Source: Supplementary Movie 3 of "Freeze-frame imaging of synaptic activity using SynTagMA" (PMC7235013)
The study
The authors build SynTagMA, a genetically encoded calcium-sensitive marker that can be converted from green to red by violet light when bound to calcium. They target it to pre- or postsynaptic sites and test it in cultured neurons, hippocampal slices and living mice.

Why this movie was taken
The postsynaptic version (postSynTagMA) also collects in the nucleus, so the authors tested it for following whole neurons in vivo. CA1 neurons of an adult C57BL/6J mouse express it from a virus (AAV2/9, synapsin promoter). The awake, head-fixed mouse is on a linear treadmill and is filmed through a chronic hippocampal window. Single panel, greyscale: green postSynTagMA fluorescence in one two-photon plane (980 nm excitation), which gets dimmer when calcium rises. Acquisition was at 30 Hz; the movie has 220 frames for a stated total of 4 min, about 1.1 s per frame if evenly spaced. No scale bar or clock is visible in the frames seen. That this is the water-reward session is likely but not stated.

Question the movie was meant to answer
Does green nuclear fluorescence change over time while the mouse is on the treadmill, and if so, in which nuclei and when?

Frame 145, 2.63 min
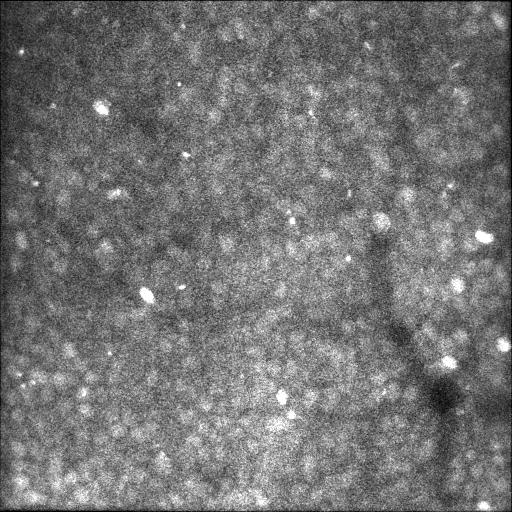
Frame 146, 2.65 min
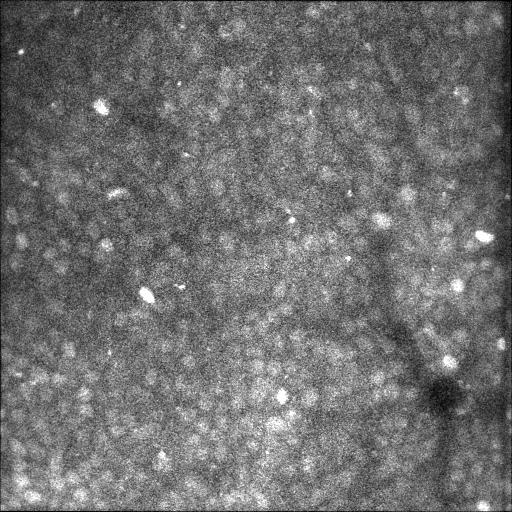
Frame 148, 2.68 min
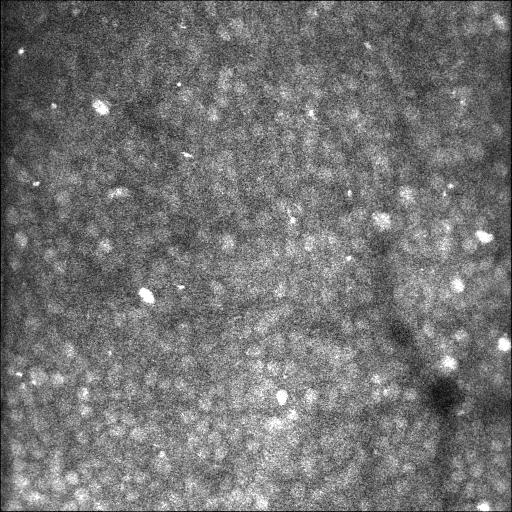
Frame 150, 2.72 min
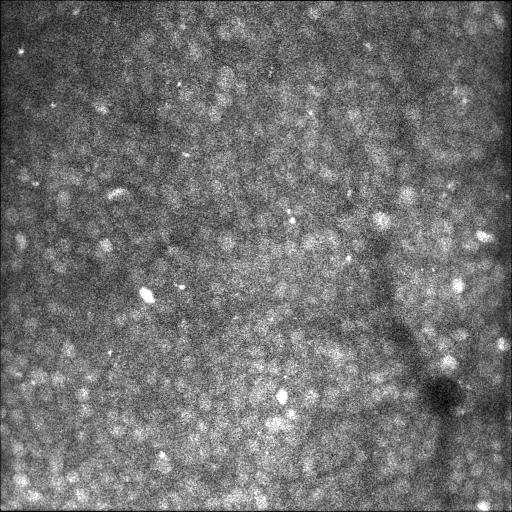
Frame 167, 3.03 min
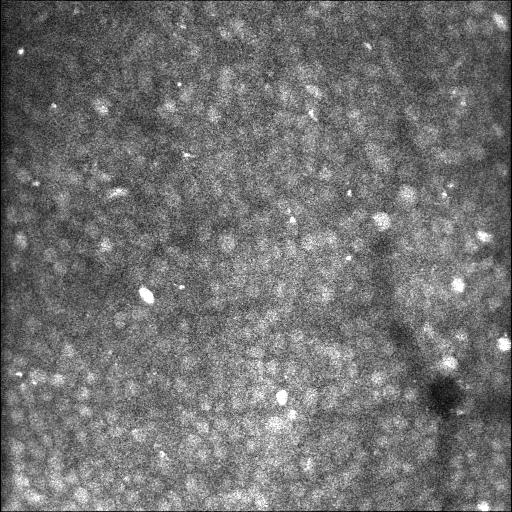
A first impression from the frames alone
Two distant, very bright nuclei lose fluorescence in the same second, at a jolt. Between 2.68 and 2.72 min the first body drops to a pale remnant. In the close-ups the bean-shaped body beyond the vessel also becomes smaller and paler at 2.72 min, earlier than the onset given in the notes. Neither returns to its former brightness when the edge body is whole again at 2.74 to 2.85 min. The body touching the round vessel also looks paler at 2.72 min. The coincidence could mean that two distant neurons fire together, for instance at a reward or a step. It could also mean that the jolt left the brain resting at a slightly different depth. The second reading would weaken the calcium interpretation of the first body's second dimming.

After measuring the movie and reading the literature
Two bright nuclei dim close together, not simultaneously
In a mouse on a treadmill, two very bright hippocampal nuclei dimmed within a few seconds of each other around a brief jolt, but one started earlier, their later courses differed, and dimmings fall this close together by chance in this movie.

What cannot be tested comes first: there is no red reference, z-stack, 30 Hz trace or speed record, so calcium is inferred, not shown. The claim is one event in one movie.

postSynTagMA dims when calcium rises, so a fading nucleus may mean a firing neuron, or a nucleus shifted out of the image plane. Two distant, very bright nuclei were reported to fade in the same second at a jolt.

Both fade. The upper-left nucleus collapses between frames 149 and 150, the largest drop among 441 nuclei. The bean-shaped nucleus loses 40-50% of its unclipped rim. The jolt is real.

They do not fade together. Display saturation hides the bean's early decline. With 6 of 6 unclipped masks it is below its earlier range by frame 147, while the first nucleus is at full brightness through 149. Frames 145-146 are movement frames, so motion may contribute to that early dip. Later the bean reaches its trough when the first nucleus has recovered; the traces are uncorrelated (r = 0.004).

Is closeness meaningful? Ten bright bodies gave 30 onsets. Pairs within 1, 2 or 3 frames numbered 3, 8 and 8; chance predicts 5.2, 8.6 and 12.1. This particular pairing arises in 19-43% of random shifts. Joint firing is therefore not supported, though not excluded.

Depth is unlikely but not excluded. Across the jolt, 8 of 9 other bright bodies stay within 7% (one rises 17%), and the count of changed nuclei is ordinary: 9 down, 12 up of 441, against medians of 11 and 10. The bout with the largest field change, frames 188-201, leaves the first nucleus at 0.98. Against this, the first nucleus falls in 2 of 9 movement bouts, and those are 2 of the 3 longest. In the earlier one two other bodies fell 15-18%. Pattern similarity was lower in both (0.91), and the neighbours of the first nucleus scattered more than usual at frame 150. Movement dependence, through firing or a small local shift, remains open for that nucleus.

Two separate dimmings, probably calcium rises, fit best. Near disappearance is within the range of CaMPARI2, dF/F 7.8.

The nearest known result is the source paper itself. Its caption presents the movie as nuclear calcium dimming, and Fig. 7f plots averaged dips of about 10% before reward. Neither it nor the supplementary legends read describe this pair. Movies 1 and 2 cannot test it. What remains is small: the 'same second' coincidence fails, and the persistent loss is not explained by field-wide motion.

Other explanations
1. Jolt left the brain at another depth (about 12%). For: bout timing, lower pattern correlation, scattered neighbours, and the bean's partial rebound between jolts; in the earlier bout 104-122 n219 (0.85) and the vessel body (0.82) also fell with the first body. Against: 8 of 9 other bright bodies unchanged across 145-152; first body unchanged (0.96-1.13) in all 5 short bouts before frame 100 and at 188-201; its masked surroundings match (r = 0.943; other epochs 0.939-0.972). A small local shift is not excluded without a z-stack or red reference.
2. Shared behavioural trigger such as a step, stop or reward (about 16%). For: movement at both deep falls of the first body; the paper's reward-locked group dips. Against: bean starts first; onsets near movement 12 of 22, 9.7 expected, p = 0.20, a weak test; the bean falls in a different set of bouts. Needs the speed and reward record.
3. Jolt blur or edge effects only (about 5%): explains the edge body, the vessel-body dip and bean dips at 150 and 152, not loss in still frames.
4. Display clipping hides the bean's early decline but cannot create dimming.

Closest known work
PMC7235013 (opened, source): nearest. Same indicator and movie; nuclear dimming read as calcium, group dips before reward. Left over: only the depth, length and timing of individual very bright nuclei, cause untested.
PMC6202339 (opened): CaMPARI2 dF/F 7.8±1.8; explains near-total dimming; no nuclear time courses in running mice seen in the passages read.
PMC7318612 (opened): z-motion alters intensity in awake mice; ~10 µm somata change relatively little with a few microns; cortical synapses.
PMC1950097 (opened): calcium passes freely into the nucleus in hippocampal neurons.
PMC5643091 (opened): deep two-photon imaging of CA1 and prefrontal activity before water; not nuclear.
PMC12229899, PMC13400744 (search results only): reward-relative and movement-related CA1 activity.

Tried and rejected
Residual in-plane shift: at most 0.3 px. Repeated frames: none. Field-wide change: median step at frame 149 is at the 77th percentile, maximum at 188. Many nuclei falling together: 8 at frames 149 and 150 against a median of 5, and 22-24 at 186-188, so the count does find a field-wide event elsewhere; rises reach 14 at frame 154, a mild field change as the jolt ends. Dark-border width failed as a jolt meter; edge-strip ratios worked. The vessel body's 'paler' look is brief. An earlier first-body rim baseline (frames 131-144) overlapped its recovery (SD 16), so it was redone on frames 136-145. Matching Fig. 7f rewards to frames was not attempted.

